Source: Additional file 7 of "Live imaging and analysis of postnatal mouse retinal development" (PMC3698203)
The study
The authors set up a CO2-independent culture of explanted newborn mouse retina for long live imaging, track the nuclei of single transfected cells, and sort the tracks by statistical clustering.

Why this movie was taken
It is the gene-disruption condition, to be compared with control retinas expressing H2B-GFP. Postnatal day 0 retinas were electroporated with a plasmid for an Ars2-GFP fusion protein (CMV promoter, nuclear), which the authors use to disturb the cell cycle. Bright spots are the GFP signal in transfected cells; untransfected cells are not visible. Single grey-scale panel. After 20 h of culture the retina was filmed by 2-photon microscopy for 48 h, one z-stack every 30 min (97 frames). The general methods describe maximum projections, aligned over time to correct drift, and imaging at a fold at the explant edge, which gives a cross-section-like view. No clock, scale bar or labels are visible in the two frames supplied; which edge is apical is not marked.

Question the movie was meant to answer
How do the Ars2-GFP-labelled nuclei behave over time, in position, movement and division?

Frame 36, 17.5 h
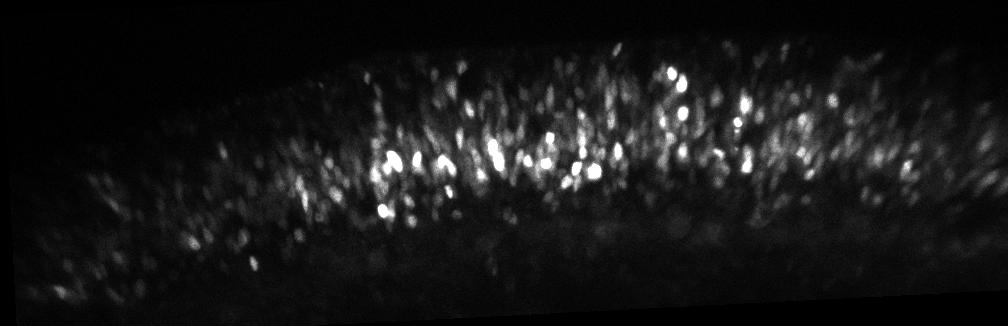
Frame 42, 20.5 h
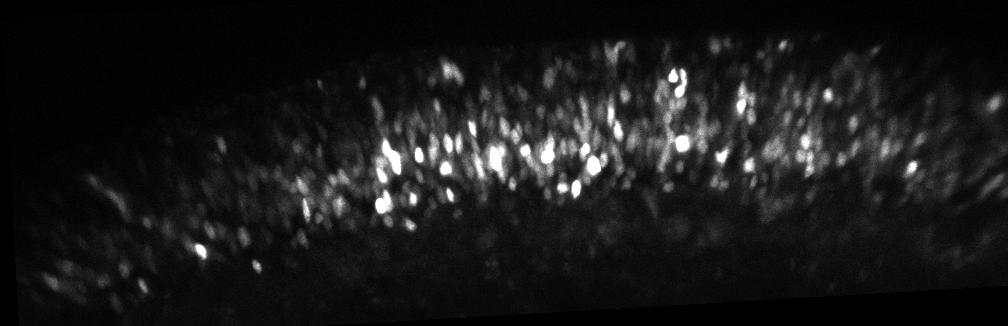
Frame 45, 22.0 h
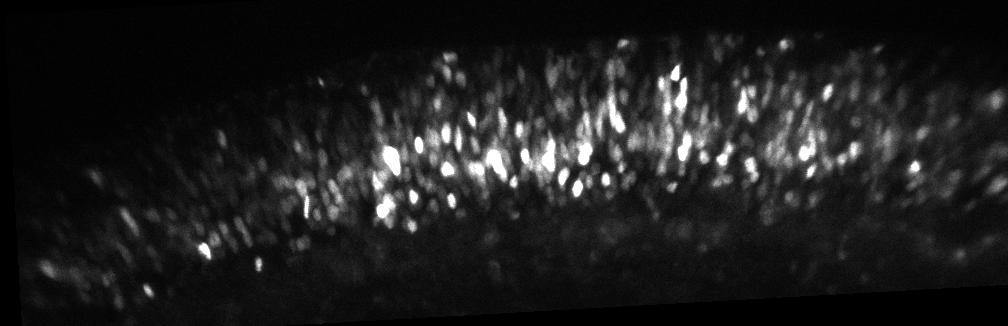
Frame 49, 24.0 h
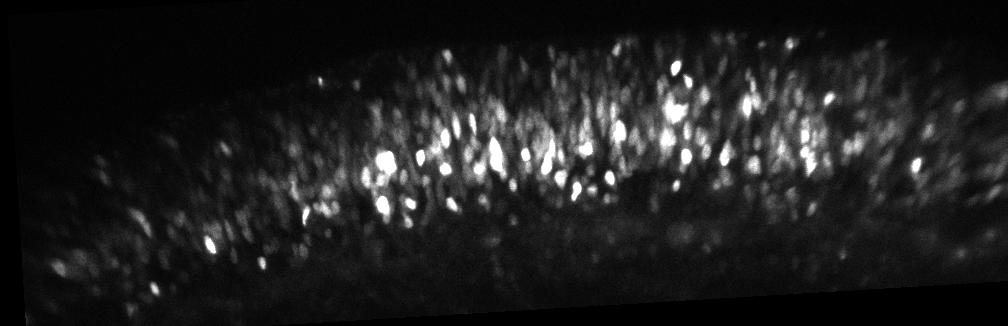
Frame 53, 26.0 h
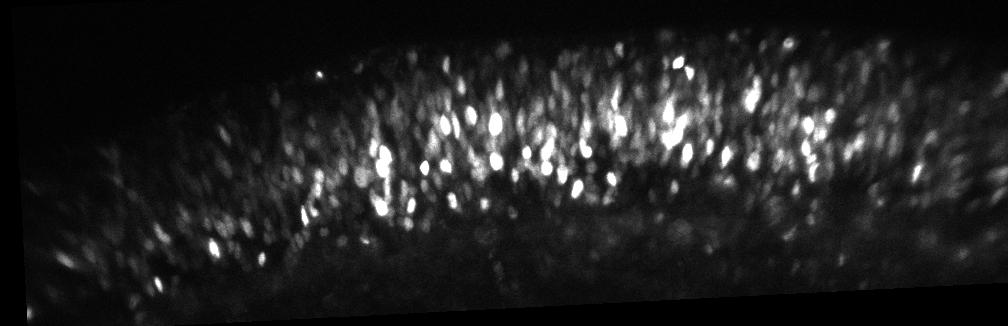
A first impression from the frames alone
Nuclear fragments line up in radial strings. At 17.5 h a round body lies toward the convex side, with specks trailing radially toward the concave side. At 30.0 h a row of round specks extends from a bright body toward the convex side. Random blebbing need not make lines. Inference: fragments may be confined to the dying cell's slender radial process, or carried by radially oriented neighbours that engulf them. The notes report fragments but do not take up this shared geometry. Two events cannot establish a rule.

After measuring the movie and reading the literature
Two breaking nuclei briefly leave radial specks
In a film of newborn mouse retina, two of five probable nuclear break-ups briefly left their bright specks in a line along the tissue's cell columns, too few to call a rule, and the cause of the lines was not tested.

When a cell in a packed columnar tissue dies, its nucleus breaks into pieces, and the shape of the space around it may decide where they go. The tests that would show this (a death marker, labelled membranes, depth, faster filming) cannot be run on this movie. The test that could be run, direction over all fragment groups found, did not support a rule.

Both reported lines are in the pixels. At 16.5-17.5 h a round body has two specks on its concave side; body and specks lie 2-9 degrees from the local nuclear axis and the string lengthens from 12 to 28 pixels. At the first of those frames, however, the two specks alone are oblique. Between the last two frames the body shifts 17 pixels convexward, more than 99.5% of linked nuclear steps, assuming it is the same body. At 29.5-30 h at least four specks form a row 29 pixels long, 5-7 degrees from the nuclear axis. That row is a zigzag in one frame and is gone by the next frame after those two.

The bright body at the base of the second row is probably a neighbour. Two nuclei stood there before; they merge in one frame, the left is then lost from view, and a body stays at the right one's position. The merge leaves this short of proof.

Screening the movie's 72 top candidates gave five probable fragment groups. Two of five are linear and near-axial, two are 38-65 degrees off, and one is near-axial but clumped. The four line-like groups give p=0.15 and all five p=0.07; the first pair's p=0.006 is inflated by selection.

None of three control movies showed a string, but the searches were weak. Isolated specks occur in S5, and S4 has a small body with tiny companions that changes position along the column, which the automatic screen missed. Specks and such movement are therefore not special to Ars2-GFP.

The best account is ordinary death, inferred from shape, with pieces sometimes spread along radial spaces. Whether a process of the dying cell or an engulfing neighbour guides them, or direction is chance, is untested.

The source paper uses this movie for movement range; its two Ars2-GFP figures, 2 and 6, show no fragments, nor do the passages retrieved. The nearest opened paper films zebrafish Müller glia engulfing, moving and splitting dying cells (PMC10820749). What is left as new is a brief row of specks in two of five groups in one explant. Interest is low.

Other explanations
1. Chance direction plus selection of striking cases (about 35-40%). For: p=0.15 with C and D included; two oblique groups; few points per line. Against: at least four specks in a 29 px near-axial row in B over two frames; A holds for two to three frames.
2. Specks from separate nuclei or depths stacked by projection (about 8%). For: dense field, maximum projection. Against: sharp specks appear and vanish together beside a changing nucleus.
3. Ars2-GFP aggregates or debris rather than nuclear pieces (about 8%). For: overexpressed fusion protein. Against: in B a nucleus is lost from view as specks appear; specks also occur with H2B-GFP.
4. Division with lagging chromatin (about 4%). For: compact body. Against: control mitoses are at the apical edge (S4; Fig 2B), these events are mid-layer or deeper, and no daughter pair was seen.
5. Microglial carriage: a form of engulfment, untestable without a label.
Rival 1 concerns direction only and can hold together with fragmentation; 2-4 concern what the specks are.

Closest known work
Nearest opened paper: PMC10820749 (opened at passages). Live zebrafish retina: radial Müller glia contact and engulf dying cells, move them to the cell body, and in one case fragment the cargo and share it among adjacent Müller cells. Same: pieces of dying cells handled by radial cells in developing retina. Differs: labelled glia, zebrafish, normal development. Left as new here: only the short-lived near-axial row of nuclear specks in 2 of 5 groups, in one unlabelled mouse explant, with the carrier unseen.
Abstract only: PMC4490561, beads-on-a-string protrusions of apoptotic monocytes; those beads lack nuclear contents, these specks carry a nuclear label. PMC6992786, Müller phagocytosis after retinal injury; no live fragment geometry. PMC2791877, stochastic apicobasal nuclear movement in zebrafish retina; intact nuclei.
No returned abstract or opened passage measures radial alignment of nuclear fragments; the search was small (titles and abstracts).

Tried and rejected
Strict spot detectors missed B's frame 60 and were loosened until both known events were recovered, so the census was tuned on those two. A dim spot at (365,250), frames 30-33, was rejected as event A: it fades without a string. Candidates at (804,151) frame 54, (602,114) frame 52 and (690,146) frame 66 looked like overlapping whole nuclei. Four-armed groups in S5 near frame 16 are overlapping nuclei. The S4 screen returned mostly coloured overlays and missed a real speck-bearing body. No Ars2 retinal death paper was found. A preference for engulfment over the cell's own process was dropped as unsupported.

